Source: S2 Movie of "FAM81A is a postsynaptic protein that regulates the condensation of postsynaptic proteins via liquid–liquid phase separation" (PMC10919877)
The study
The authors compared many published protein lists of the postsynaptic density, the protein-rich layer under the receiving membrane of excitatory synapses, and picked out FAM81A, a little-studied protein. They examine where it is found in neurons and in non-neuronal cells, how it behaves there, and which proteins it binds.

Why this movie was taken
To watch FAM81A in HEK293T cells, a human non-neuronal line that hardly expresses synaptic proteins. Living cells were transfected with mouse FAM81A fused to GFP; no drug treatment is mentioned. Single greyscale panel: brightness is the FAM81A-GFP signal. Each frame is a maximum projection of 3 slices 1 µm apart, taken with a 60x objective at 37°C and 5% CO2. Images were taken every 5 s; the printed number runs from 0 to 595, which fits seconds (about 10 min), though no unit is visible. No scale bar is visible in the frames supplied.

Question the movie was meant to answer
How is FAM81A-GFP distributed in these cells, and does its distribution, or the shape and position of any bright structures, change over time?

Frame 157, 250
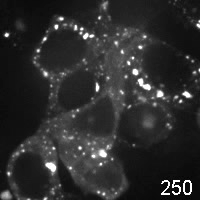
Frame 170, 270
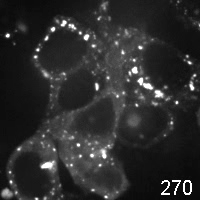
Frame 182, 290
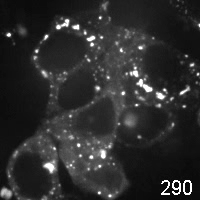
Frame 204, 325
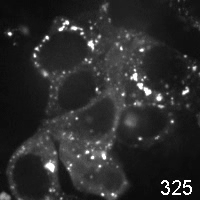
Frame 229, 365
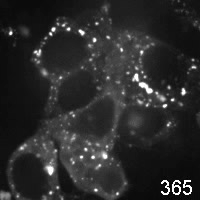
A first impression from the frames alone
A solitary FAM81A body goes from a blurred glow to the brightest smooth oval, and broadens at the end. Seen: this cell has one very large, unlobed body and only small peripheral puncta. The body is dim and blurred for most of the movie, is brighter at 435-440, dims at 460-475, is bright again at 495, and is an intense broad oval by 595. During 495-580 it often has a bright core with a hazy skirt on one side. Inference: the reversals and the skirt fit a tilted or deep object crossing the focal slices. The broadening at 580-595 is not explained by focusing alone, although display saturation can widen an outline. It is the one large body that does not look like a cluster of units, so it may be a different material state, or an inclusion that has taken up most of the cell's assembled FAM81A.

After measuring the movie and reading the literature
A large protein body probably drifts into focus
In one human cell, a single large clump of the synaptic protein FAM81A looks like a hazy glow for minutes and then a bright oval, probably mostly because it moved into the thin layer being imaged, although the movie cannot rule out that it also grew.

The test that would decide this case, summed intensity through a full z-stack, cannot be run, and the modelling test that could be run came out mixed. What follows concerns 1 body in 1 cell.

SEEN. One dominant FAM81A-GFP body lies in the cell below the row of large bodies. It is a broad glow for the first 170 s, brightens at 430-440 s, dims at 460 s, brightens by 495 s and ends as a clipped oval. The glow lies over the dark nuclear oval, drifts right until about 230 s, moves left by about 27 px (7 um) by 280 s, and ends at the nuclear edge. In the last minute it widens 3 times, and 2 of the 3 widenings reverse.

INFERRED. I think axial motion and tilt into a thin section are the main cause, at about 75%. The images are maximum projections of three slices over 2 um. Brightness reverses within a minute, peak falls as width rises (r=-0.72, 120 images), and the rest of the cell in the section loses only about 1.7k counts while the body gains about 10k, with no merging punctum seen.

AGAINST. A constant body at changing depth fits the flux and width of three epochs within 20% in 0 of 216 parameter sets and within 35% in 28. The parameters are assumed and tilt is not modelled, so this neither proves nor excludes focus; my earlier claim that defocus alone suffices is withdrawn. Before 415 s flux and width are unrelated (r=-0.05). Field sharpness does not follow the body, the neighbouring punctum shares only a trend, and the final signal is about twice the start. Growth, alone or added, therefore keeps about 20%.

The reader's statement that focusing cannot explain the final broadening is not established: rotation and clipping (6 to 45 pixels between 580 and 595 s) contribute, but the last jump, 26 px in 5 s, exceeds anything in the lower-left control body (at most 15 px in 15 s). A separate material state is untested: a blurred or clipped image looks smooth whatever it contains. The body holds most in-section assembled signal (20.2k against 2.5k), but uptake was not seen, and at least one other cell has a compact dominant body.

The paper shows the glow in Fig 7A without comment and describes large stable structures. The nearest opened paper, PMC1090566, reports single cohesive perinuclear bodies of an overexpressed GFP fusion. Little is left as new: mainly a caution about thin projections.

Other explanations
(a) True growth or fusion in the last 100-150 s, alone or on top of axial motion: about 20%. For: final signal 2x the start; the last widening is the largest of 3; a constant-body model fits only loosely (0 of 216 within 20%); fusion occurs in another cell (Fig 7B). Against: reversals, no merging punctum, no loss of about 10k in the section. Supply from outside the section is untested.
(b) Whole-field focus drift as the cause of axial motion: about 15%. For: saturated pixels in the neighbouring row fall 151 to 55 as this body brightens, with diffuse signal in another cell 72 to 66. Against: field sharpness r=-0.20, own periphery r=0.07.
(c) Material above the cell or from another cell: about 10%. For: early position over the nuclear oval. Against: it ends within this cell's outline. No membrane or nuclear marker.
(d) Separate material state or aggresome-like inclusion: cannot tell. For: compact, perinuclear, 20.2k against 2.5k in in-section puncta at 550-595 s. Against: a blurred or clipped image would look smooth whatever it contained; a second compact body exists. FRAP, hexanediol on this body and markers are absent. 'Has taken up' FAM81A during the movie was not seen.
(b)-(d) can coexist with axial motion, so figures do not sum to 100%.

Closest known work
Nearest: PMC1090566 (opened by keyword): EB1-deltaN2-GFP in COS-7 forms single large perinuclear, cohesive aggregates with constant small shape changes at 1 frame/5 s, plus small motile structures. Same: one dominant compact perinuclear body with small puncta. Differs: misfolded mutant, shown by markers to be an aggresome, and smaller structures were seen joining it, which is not seen here. Left as new: only the protein and the apparent brightening, whose cause is untested.
PMC10919877 (source, opened by keyword): same movie; reports large stable FAM81A structures and maximum condensate size, not this body.
PMC5144149 (opened by keyword): Cav1-GFP perinuclear aggresomes shown by markers; different protein.
PMC10607852 (opened by keyword): condensate results depend on single plane, Z-projection or 3D; influenza inclusions, no body followed through focus.
PMC11536049, PMC2576168 (abstract openings only): aggresomes in HEK293 and other lines.

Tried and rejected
Claim that defocus alone is sufficient: withdrawn after the joint test (0 of 216 parameter sets within 20%, 28 of 216 within 35%; epochs alone within 20%: early 29, middle 81, late 31 of 216).
Companion punctum as focus control: r=0.84 at 360-595 s, 0.73 at 420-555 s, but step-to-step 0.04 and detrended 0.07; dropped.
Flux against width as a focus signature: r=-0.48 over all images but -0.05 at 0-415 s; mixed.
Field sharpness as driver: not correlated. Cell depletion as proof of growth: fall of about 1.7k only, against a gain of about 10k.
Clip-aware fit shifts between core and halo; total goes 17.7k at 580 s to 32.6k at 595 s.
Top-left blob as control failed because the tracker jumped. First lower-left tracking was misplaced and redone: its area changes by at most 15 px in 15 s, whereas the target changes by 26 px in 5 s at 580-585 s, so that control does not account for the late jump.
Literature searches for focus mistaken for condensate growth gave no direct match.

